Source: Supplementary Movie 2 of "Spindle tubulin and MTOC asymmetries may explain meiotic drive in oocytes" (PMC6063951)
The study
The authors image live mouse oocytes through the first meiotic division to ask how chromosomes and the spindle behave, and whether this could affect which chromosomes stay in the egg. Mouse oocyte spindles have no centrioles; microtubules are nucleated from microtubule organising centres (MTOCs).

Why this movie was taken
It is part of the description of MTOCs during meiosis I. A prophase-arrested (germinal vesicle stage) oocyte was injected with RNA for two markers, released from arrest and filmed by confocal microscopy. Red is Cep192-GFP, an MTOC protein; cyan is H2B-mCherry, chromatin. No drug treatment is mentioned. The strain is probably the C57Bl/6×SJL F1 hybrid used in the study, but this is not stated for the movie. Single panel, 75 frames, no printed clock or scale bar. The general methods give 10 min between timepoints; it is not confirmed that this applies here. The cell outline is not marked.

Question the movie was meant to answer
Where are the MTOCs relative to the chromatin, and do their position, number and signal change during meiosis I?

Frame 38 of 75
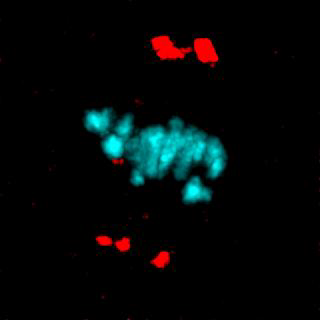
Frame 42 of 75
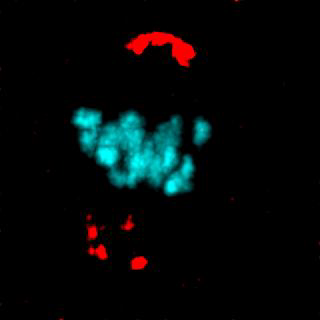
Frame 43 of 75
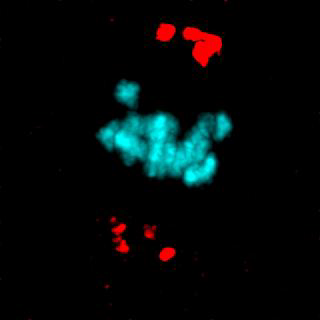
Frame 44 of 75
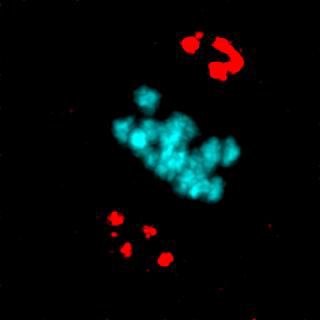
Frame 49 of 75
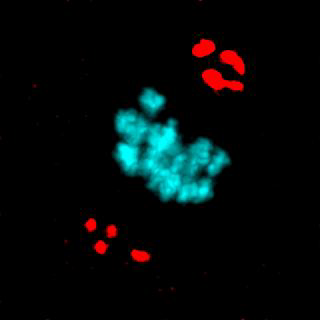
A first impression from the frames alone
Split Cep192 groups of one meiosis I pole may become the two meiosis II poles. The far pole keeps a divided layout for much of late prometaphase: a changing cluster on one side and one compact MTOC on the other, which never clearly join (frames 38 to 57; a similar side-to-side split is present from about frame 24). After anaphase, the tracked set carries Cep192 at two separate sites near opposite ends (frames 60, 62). At frame 62 one site is a small rosette of dots and the other a single spot, resembling the cluster-plus-single layout at frame 57. By frames 66 to 67 MTOCs sit at two opposite ends of the new spindle. Inference: lateral splitting of one meiosis I pole may set the future meiosis II axis, so bipolarity is partly inherited and not built wholly by new sorting. The old cap pole is also in two pieces at frame 57, so two-part poles may be general. The tracked set appears to switch around frame 59, so its identity as the far-pole set is inferred.

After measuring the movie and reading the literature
Egg-side pole may seed both second-division spindle poles
In the one mouse oocyte filmed, the chromosomes kept by the egg carry two separate spots of a spindle-organising protein soon after the first division, and these appear to move apart to the two ends of the second spindle, but whether they are the same two groups seen before division cannot be told from this movie.

The decisive test cannot be run here: nothing marks individual MTOC pieces, and there is one cell. Descent and cause are untested.

Mouse oocyte spindles lack centrioles; their poles are groups of MTOCs. One pole of the first spindle stays in the egg, which must quickly build a second two-ended spindle. The first reader proposed that the inner pole is already divided in two and that its parts become the two new poles.

Before anaphase the claim is half right. One compact Cep192 body stays apart from the others through frames 38-57 (gap 28-61 px). But the rest is not a lasting cluster: in frames 39-47 all foci are about evenly spaced. Movie 3 is a 3D rotation best matching frame 50 of this same cell. It gives spacings of 48, 54 and 37 px where the flat view gives 48, 38 and 20. The pole is a loose group, its two-part look partly a viewing effect. Ring-shaped poles are known (PMC3777981).

After anaphase the evidence is better. The egg set carries two separate Cep192 sites from frame 59, at every threshold from 60 to 180. Their distance grows from 43 to 159 px by frame 67 and the line joining them stays within 53-76°. Relative to the chromatin, each site moves 1-14 px per frame up to frame 64, against 43-66 px if they swapped. The sites are apart about 50 minutes before the chromosomes spread at frame 64, at 10 min per frame, which Fig. 6e supports.

Several measurements go against the full story. The egg set is cut off at frame 58. The area ratio of the two groups goes 2.5, 0.83, 1.35, 2.0, with saturated pixels. Extra foci lie between the sites at frames 62-64, one as large as the lower site at frame 63, so pieces may mix. The spindle axis jumps from 76° to 30° between frames 67 and 68. The polar-body set is also two-part at first, yet its visible foci are later all at one end: 1 of 2 sets became bipolar, so two sites are not sufficient. Both sets and the spindle axis do turn in the same sense across frames 57-59 (+43°, +24°, +61°).

The paper appears to show this oocyte in Fig. 6e, up to anaphase, with the split visible but not mentioned. The nearest opened work, PMC4501430, follows Cep192 splitting and regrouping in meiosis I. Fast meiosis II bipolarity is credited to cytoplasm (PMC7253481). Ten searches found no report of inheritance between spindles, but key older papers were not read. Photoconversion with 1-2 min imaging would decide it.

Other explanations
1) LOOSE RING OR TRIANGLE SEEN IN PROJECTION explains the meiosis I 'split' (about 50%, for that part only). For: 3D spacing 48/54/37 px, even spacing in f39-47; ring-shaped poles known (PMC3777981); the source's own Fig. 7 cartoon draws poles as several MTOCs in an arc. Against: the single is separate in 3D too; does not explain f59-67.
2) NEW SORTING: pieces mix after anaphase and are sorted into poles afresh (about 35%). For: f57-59 gap, area flip, intermediate foci at f62-64; meiosis II bipolarisation is fast, Ndc80-independent and supported by cytoplasm (PMC7253481). Against: two sites are apart by f59, about 50 min before chromosomes spread at f64, and link cheaply onward.
3) WRONG SET TRACKED (about 5%): both sets are visible at f58 and f59, and the right-hand one has the bright MTOCs.
4) SATURATION OR THRESHOLD (below 5% for two sites at f59-60): two at all thresholds 60-180. It does undermine amounts. No repeated frames in 55-71.

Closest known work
Nearest opened: PMC4501430 (by keyword), Cep192-labelled MTOCs fragment, regroup and merge into two meiosis I poles, filmed NEBD to MII. Same: marker, MTOC splitting before bipolarity. Different: passages read concern meiosis I and say nothing of what meiosis II poles inherit. Left as new: two separate Cep192 sites on the egg set from about 20 min after anaphase onset that link forward to both meiosis II poles, in one cell.
PMC7253481 (by keyword): meiosis II spindle bipolar within 0.1 h of MII entry, credited to cytoplasmic factors such as Prc1; MTOC inheritance not proposed in passages read.
PMC6680117 (by keyword): anaphase I to interkinesis 40 min, interkinesis 40 min, prometaphase II 70 min, matching this movie; centromeres only.
PMC3777981 (by keyword): ring-shaped oocyte poles; supports rival 1.
PMC4319955, PMC5797964, PMC5674873 (by keyword): nothing on this in passages read.
Schuh & Ellenberg 2007 and Carabatsos 2000 were not read and could describe it.

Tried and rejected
Stable cluster-plus-single layout: rejected for f39-47. Tight cluster far from single in 3D: weakened. Size asymmetry carried across anaphase: not found. f62 rosette as a fingerprint of the f57 cluster: rejected, since the site is one spot at f60 and a streak at f61. 'Two-part poles become bipolar in general': not kept, the polar-body set's foci end at one end. 'Only two sites throughout': not kept, extra foci at f62-67. Movie 3 as a repeat: rejected, same oocyte. Wrong-set tracking: unlikely.

